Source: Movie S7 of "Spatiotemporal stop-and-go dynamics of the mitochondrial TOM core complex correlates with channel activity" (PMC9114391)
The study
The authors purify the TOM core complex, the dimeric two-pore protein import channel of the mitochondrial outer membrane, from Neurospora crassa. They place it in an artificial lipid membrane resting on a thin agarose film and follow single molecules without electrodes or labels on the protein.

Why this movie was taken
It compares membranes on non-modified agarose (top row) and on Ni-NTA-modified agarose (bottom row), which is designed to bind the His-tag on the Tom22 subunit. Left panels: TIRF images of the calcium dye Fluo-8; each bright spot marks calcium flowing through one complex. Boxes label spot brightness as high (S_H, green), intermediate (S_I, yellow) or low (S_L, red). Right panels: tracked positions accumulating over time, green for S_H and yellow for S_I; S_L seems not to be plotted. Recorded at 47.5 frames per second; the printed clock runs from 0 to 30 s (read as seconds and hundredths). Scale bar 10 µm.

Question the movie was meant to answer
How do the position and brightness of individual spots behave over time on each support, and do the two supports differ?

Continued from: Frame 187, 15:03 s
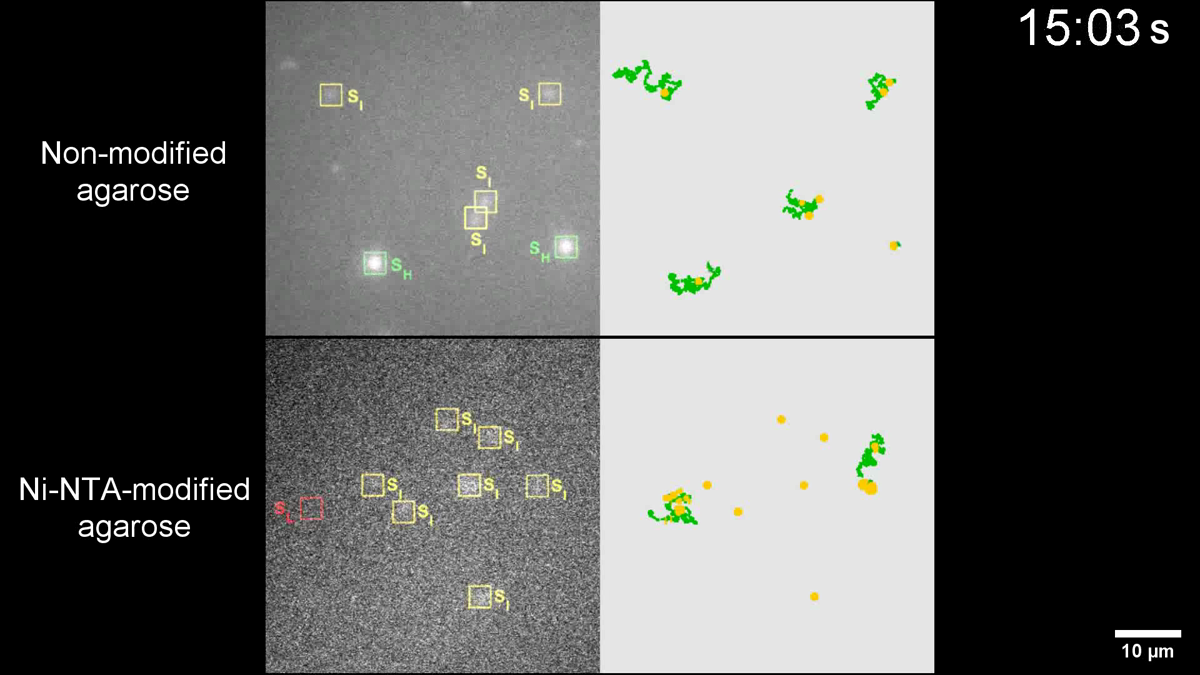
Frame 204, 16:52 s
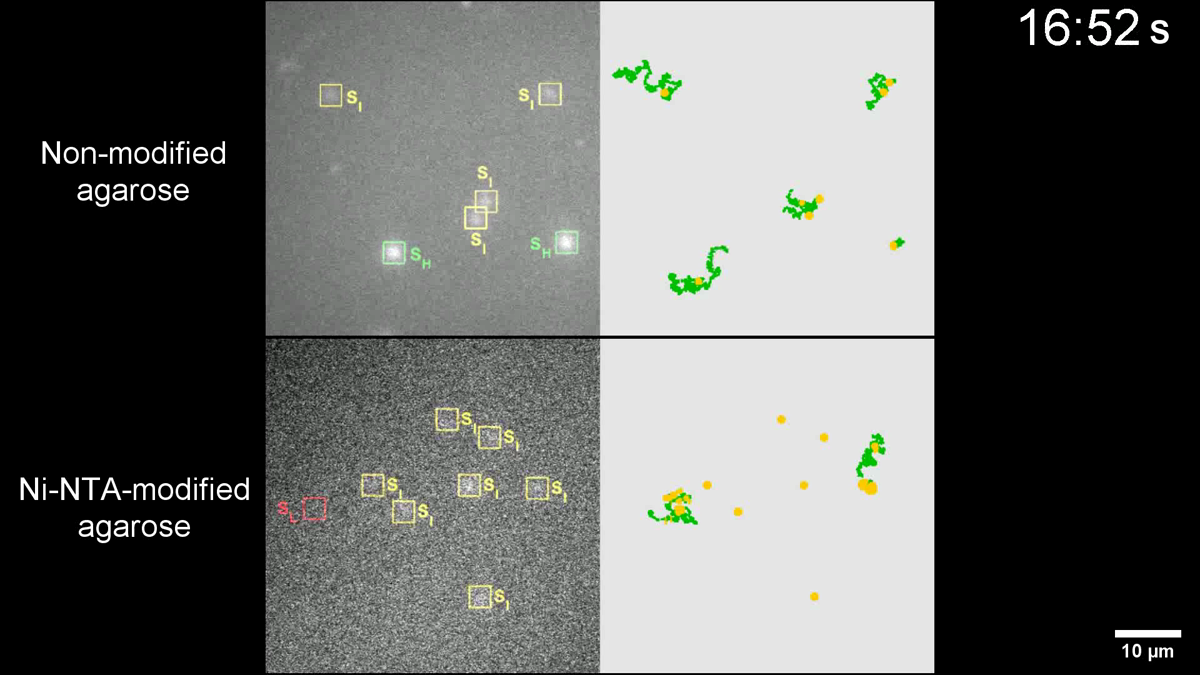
On plain agarose, a complex can shut fully and reopen without being captured. The long-mobile one is in S_H until 15:48, drops to S_L at 15:54 for one frame close to the same place, and by 16:01 is bright again about 0.6 µm on. It then keeps wandering, ending roughly 3.5 µm from its 15:03 position. Both pores probably closed for about 0.1 s, since its S_H neighbour stayed bright; an S_I step or short stop could still be too fast to see.

That neighbour, the complex released after more than 14 s of arrest, does the same at 16:26: S_L for one frame, then S_H again by 16:33. Otherwise it stays bright, so its reopening was lasting. It shifts back and forth by up to about 1 µm with little net travel: free but lingering near its old site, by chance or through local hindrance. The other four remain held in S_I.

On Ni-NTA agarose all seven arrested complexes stay in S_I, the latest for over 7 s. The eighth has now been dark for more than 4 s; its box jitters without drifting, but with almost no Fluo-8 signal to track, long closure and loss from the membrane remain indistinguishable.

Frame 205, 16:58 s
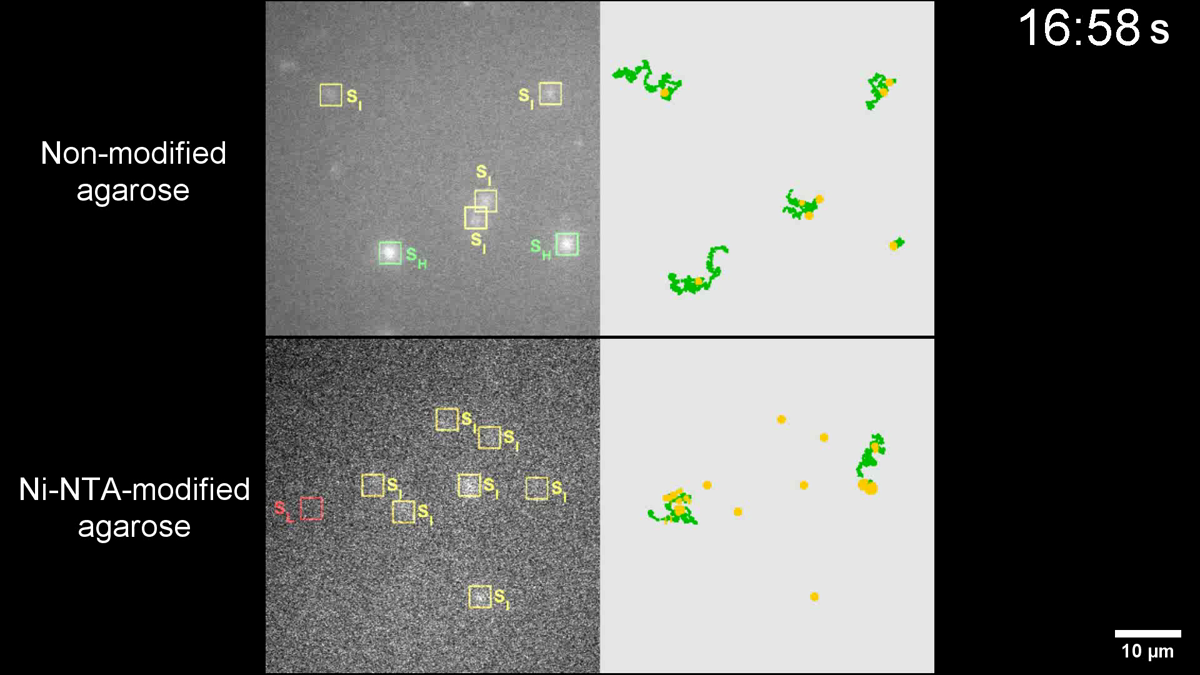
No complex switches state in this 0.1 s, so the interval shows only how the two populations move while their pores stay as they were. On plain agarose the long-mobile S_H complex shifts about 0.6 µm while staying bright. That is a plausible step for a membrane protein diffusing freely in a fluid bilayer (roughly 1 µm²/s, though one step gives only an order of magnitude). The recently released S_H complex moves about 0.2 µm at most, close to tracking error, and so still lingers near its old site with its pores apparently open. The four held S_I complexes do not move.

On Ni-NTA agarose the seven arrested complexes stay fixed in S_I; slight differences in their brightness are within the noise. The eighth remains in S_L with no detectable calcium plume, so the small shift of its box cannot be read as movement, and long closure and loss from the membrane remain unresolved.

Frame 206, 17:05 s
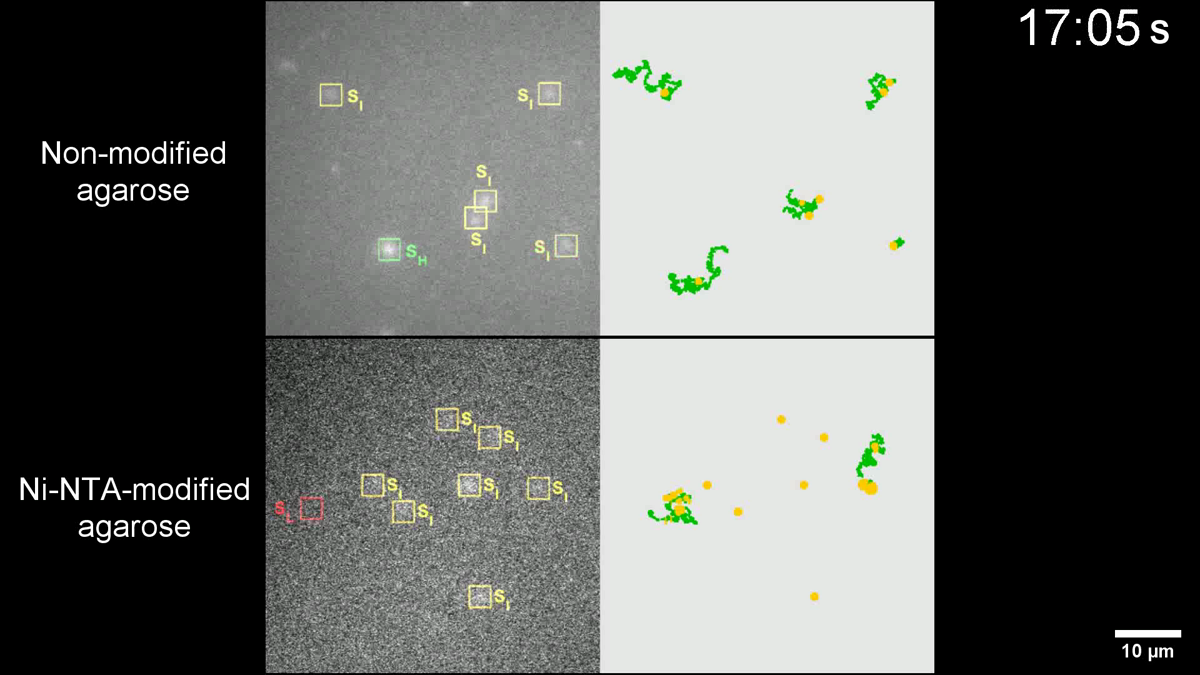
The complex on plain agarose that was held for more than 14 s and then released loses conductance again: it was bright in S_H at 16:58 and is faint in S_I by 17:05, about 2.4 s after it came free. One of its pores probably shut within this 0.1 s while the other still passes calcium. The other mobile complex moves about 0.6 µm and stays in S_H, but it too is dimmer by about a quarter, so part of the drop could be a detection effect. The dimmed complex shifts only about 0.2 µm, close to tracking error, and lies roughly 1 µm from its original hold site. A new grip nearby is possible. It had already barely moved in the previous interval while still in S_H, but it had been lingering anyway, and one S_I reading cannot separate recapture from a brief flicker.

The four other plain-agarose complexes and the seven on Ni-NTA stay fixed in S_I. The eighth remains dark in S_L.

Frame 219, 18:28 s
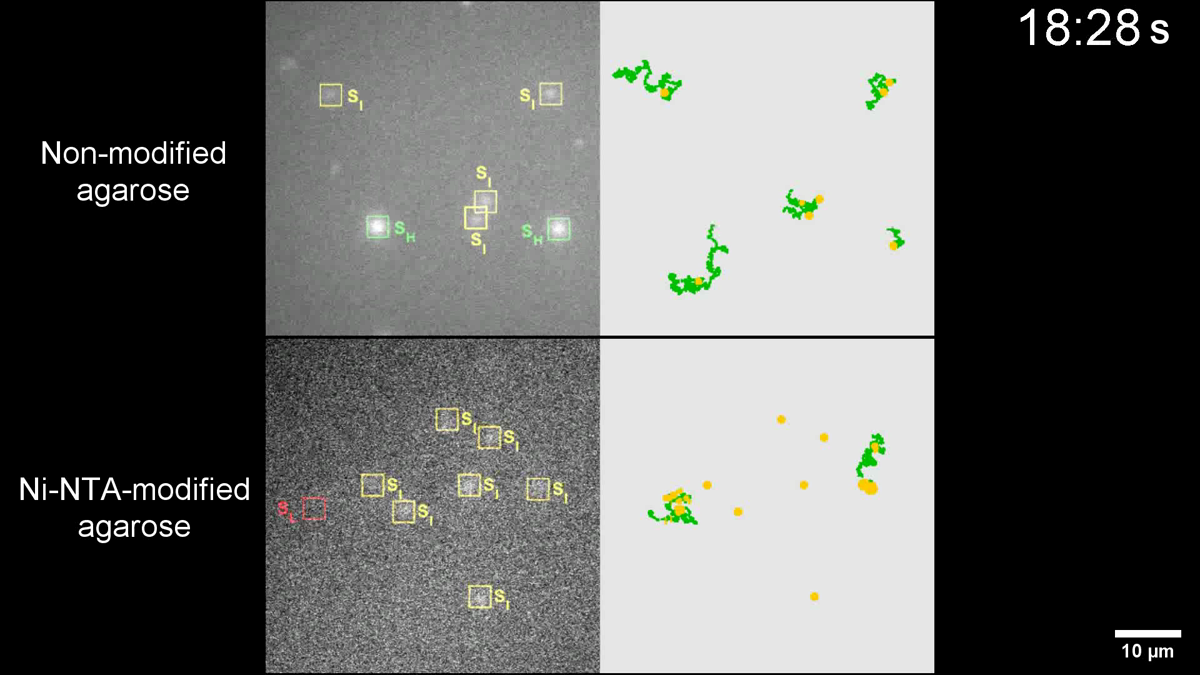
The complex on plain agarose that lost conductance at 17:05 regains it at once: it is bright in S_H again in the next frame, so S_I lasted about 0.1 s. One pore probably closed and reopened. The other mobile complex, still S_H, was also dimmer at 17:05, so a detection effect could have exaggerated the drop. My suggestion of a new grip there now looks weak; any hold was very brief.

Once reopened, this complex leaves its lingering place and is over 2 µm away by 17:30. It then ranges over only about 1 µm until about 18:15, still in S_H, before ending nearly 3 µm from its 17:05 position. That is slow movement rather than a stop, within what free diffusion can produce, so low mobility over such a short time does not require a closed pore. The other S_H complex travels about 4 µm, as expected for unhindered diffusion in a fluid bilayer.

The four held complexes on plain agarose and seven on Ni-NTA stay fixed in S_I, the newest Ni-NTA arrest now exceeding 9 s. The eighth remains dark in S_L, its fate still unresolved.

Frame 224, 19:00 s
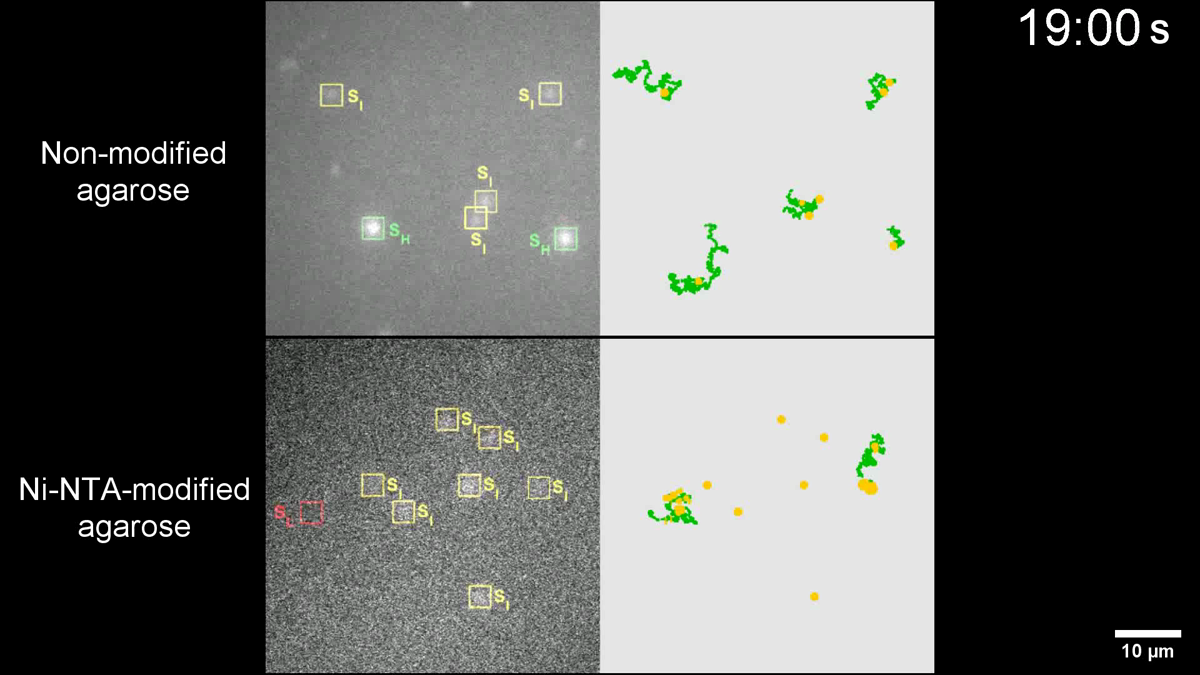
No complex changes state in this roughly 0.5 s, so the mobile molecules show only how they travel with their pores apparently open. On plain agarose the complex released after more than 14 s of arrest drifts about 1.7 µm, steadily bright in S_H, and ends about 1.6 µm from its original hold site, having been nearly 3 µm away. Coming back toward that region has not recaptured it, though it has not reached the site itself. The long-mobile complex moves about 0.6 µm one way, then reverses past its start and ends about 0.8 µm from it, the aimless path Brownian motion predicts. The four held complexes stay in S_I.

On Ni-NTA agarose seven complexes remain arrested in S_I, the latest for nearly 10 s. That one's position jitters by about 0.5 µm and its recorded S_I points form a broader cluster than the other six. A slacker tether is possible, but localization error on so faint a Fluo-8 plume could also produce it. The eighth stays dark in S_L, now for over 6 s, and still cannot be told apart from a lost complex.

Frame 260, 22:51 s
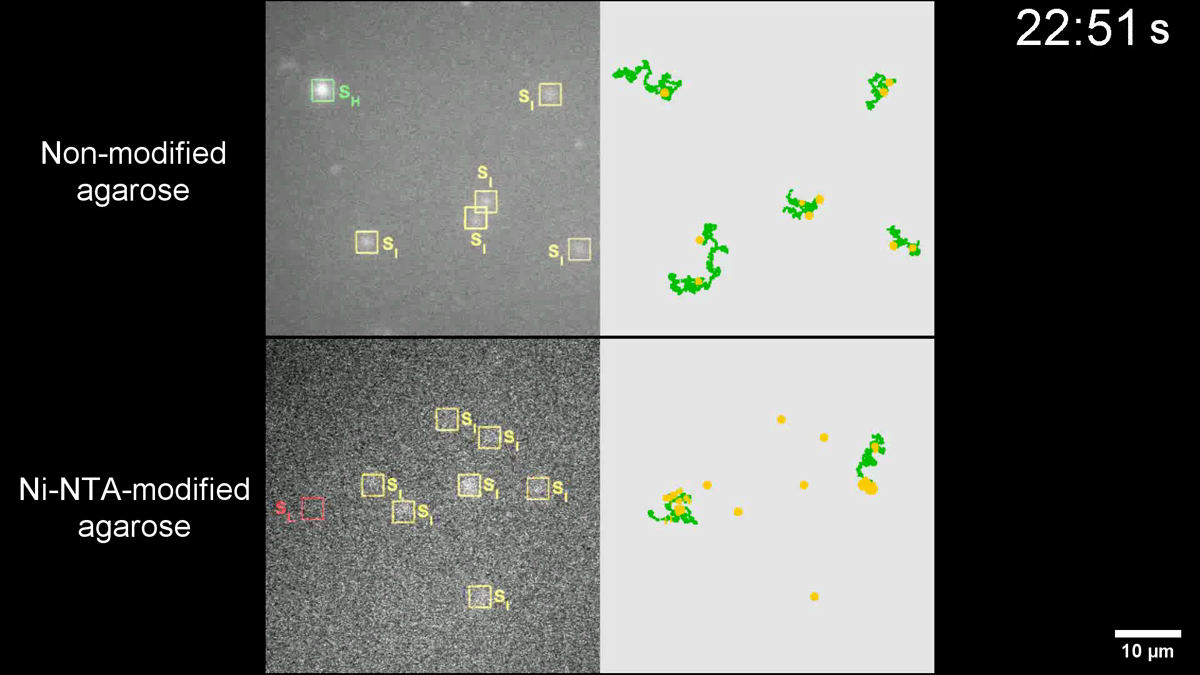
On plain agarose, capture and release run side by side. The long-mobile complex loses conductance: it is in S_H at 20:04, in S_I about 0.8 µm away by 20:10, and then fixed for over 2.5 s. The complex once held for 14 s wanders in S_H, blinks to S_L at 20:55 for one frame, returns to S_H for 0.5 s, and only then reads S_I from 21:34, fixed about 3 µm from its original site. Its full closure was thus a separate event from the new hold.

Meanwhile a complex held for about 8.5 s comes free. At 20:30 it is fully bright in S_H, still within about 0.2 µm of its site, and over the next 0.3 s it moves about 1 µm off. Full reopening therefore came before, or together with, release. It dims to an S_I level at 20:55 when already about 1 µm away, and reads S_I once at 22:31, probably brief pore flickers while mobile.

On Ni-NTA agarose the seven arrested complexes stay in S_I apart from single S_L frames in two of them (21:21 and 22:38), the newest now held for over 13 s, while plain agarose exchanges molecules. The eighth stays dark, its fate unresolved.

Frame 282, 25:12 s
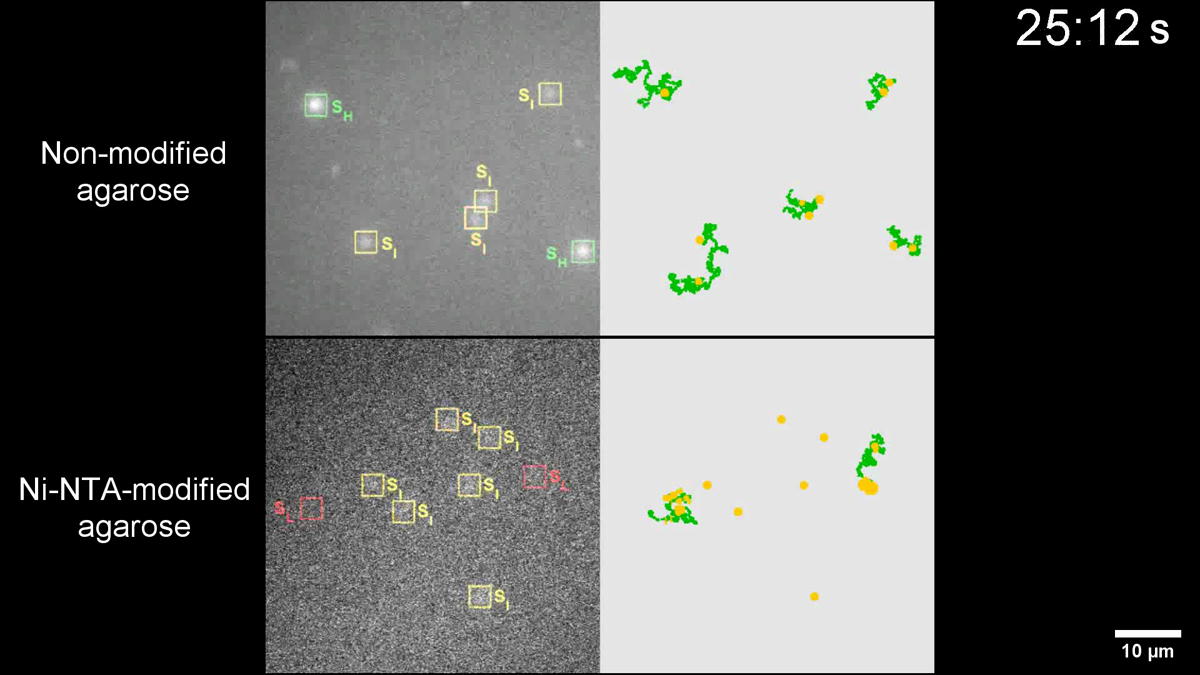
On plain agarose, the complex once held for over 14 s is released again after about 1.9 s at its second site. It is bright in S_H at 23:29, within about 0.2 µm of that site, then about 0.8 µm away by 23:42 and roughly 2 µm by 24:27. Here too a second pore reopens before, or together with, mobility. By 25:12 it is back within about 0.6 µm of the hold site without recapture. Another S_H complex diffuses on, blinking to S_L for single frames at 22:57 and 23:10. The other four stay in S_I, but for one S_L frame at 24:52 in the central held complex, which does not move.

On Ni-NTA agarose, the loosely fixed complex becomes unstable. It reads S_L for one frame at 23:16, then S_I on its site, and at 24:40 turns S_H within about 0.3 µm of it, drifting to about 0.8 µm by 24:52 before it dims to S_I and then S_L by 25:12. Its pores evidently still work after more than 15 s of arrest, and reopening seems not to have waited for release, although a slack tether and brief release both fit. The six original anchored complexes stay in S_I apart from one S_L frame; the eighth remains dark.

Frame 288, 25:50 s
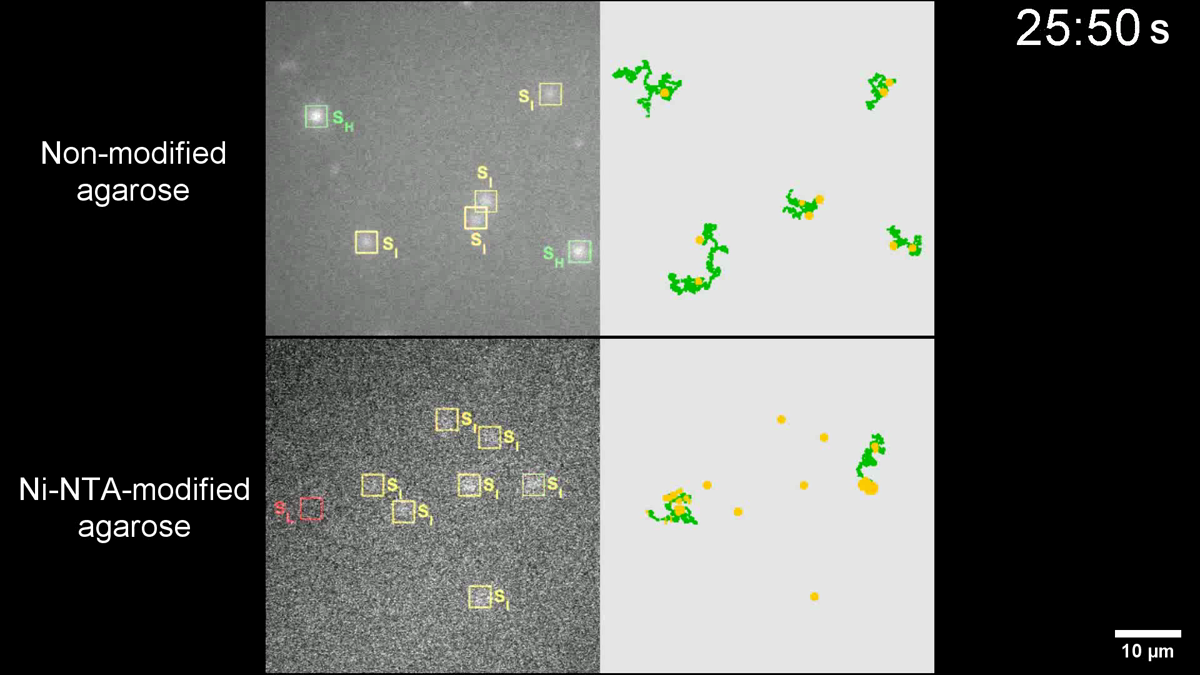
On Ni-NTA agarose, the loosely fixed complex regains full conductance and then loses part of it, now slightly off its old hold site. Dark at 25:12, it shows a clear calcium plume in S_H from 25:18 to 25:44, about 0.5 s, before reading S_I by 25:50. While bright it stays about 1.2 to 1.6 µm from that site, shifting little, so it has probably been released and is either moving slowly or on a very slack tether; free diffusion over so short a time need not carry it much farther. The six anchored complexes stay in S_I. The eighth gains two isolated S_I labels without a visible plume, so these are probably noise, and some of the scattered S_I points in its track may be too.

On plain agarose, one S_H complex vanishes to S_L for less than about 0.2 s while its S_H neighbour stays bright, then recovers within about 1 µm, consistent with both pores shutting briefly without capture. That neighbour lingers near its second hold site in S_H, so proximity alone does not close a pore. The four held complexes are unchanged.

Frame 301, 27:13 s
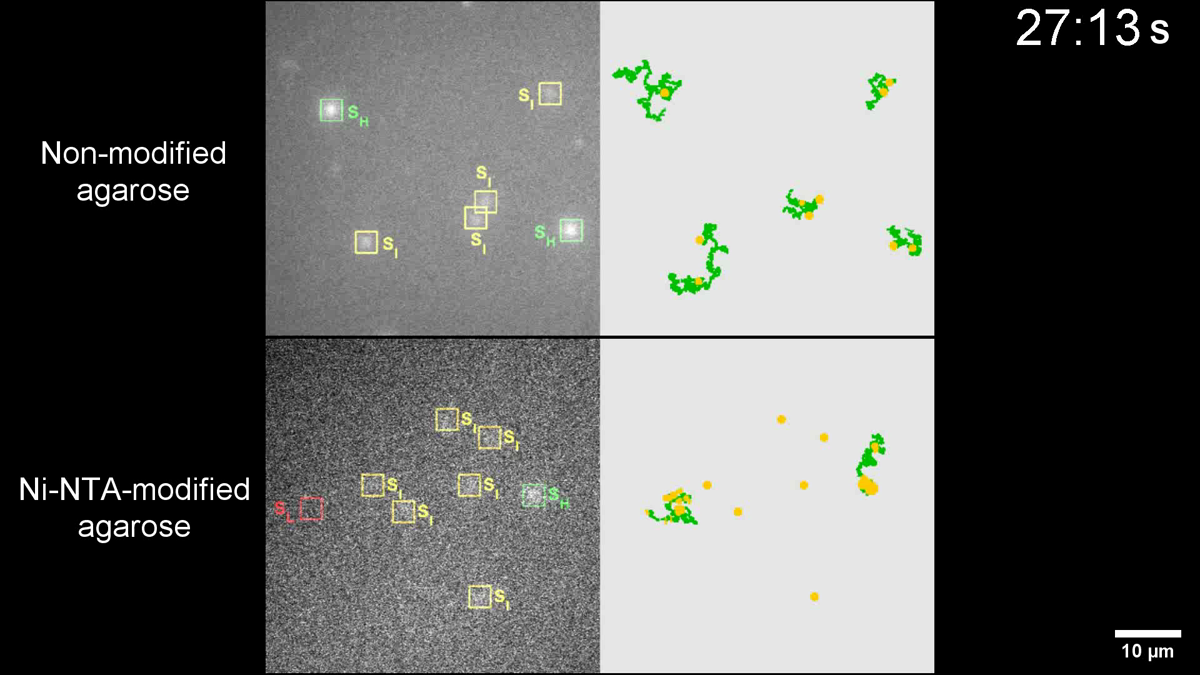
On Ni-NTA agarose, the loosely fixed complex has left its hold site but lingers near it while its conductance swings. It is S_I about 0.7 to 1.4 µm from the site until 26:22, S_H at 26:28, dark for one frame at 26:35, bright in S_H at 26:48, S_I at 27:00 and S_H again by 27:13, about 1.2 µm away. It therefore reads S_I away from its old site for several frames, so it either moved with one pore shut or was loosely gripped elsewhere. Slow release, or a slackening tether, now seems more likely than stable capture. One of the six anchored complexes reads S_L once and then S_I at the same place; in so faint a signal this may be noise. The eighth's isolated S_I label again has no plume.

On plain agarose, the complex lingering near its second hold site escapes about 3.5 µm in S_H without recapture. The other mobile complex moves over 2 µm, dimming at 26:03 and 26:48 though labelled S_H, and vanishing to S_L for one frame at 27:07; its neighbour stays bright, so its pores probably flickered shut without arrest. The four held complexes stay in S_I.

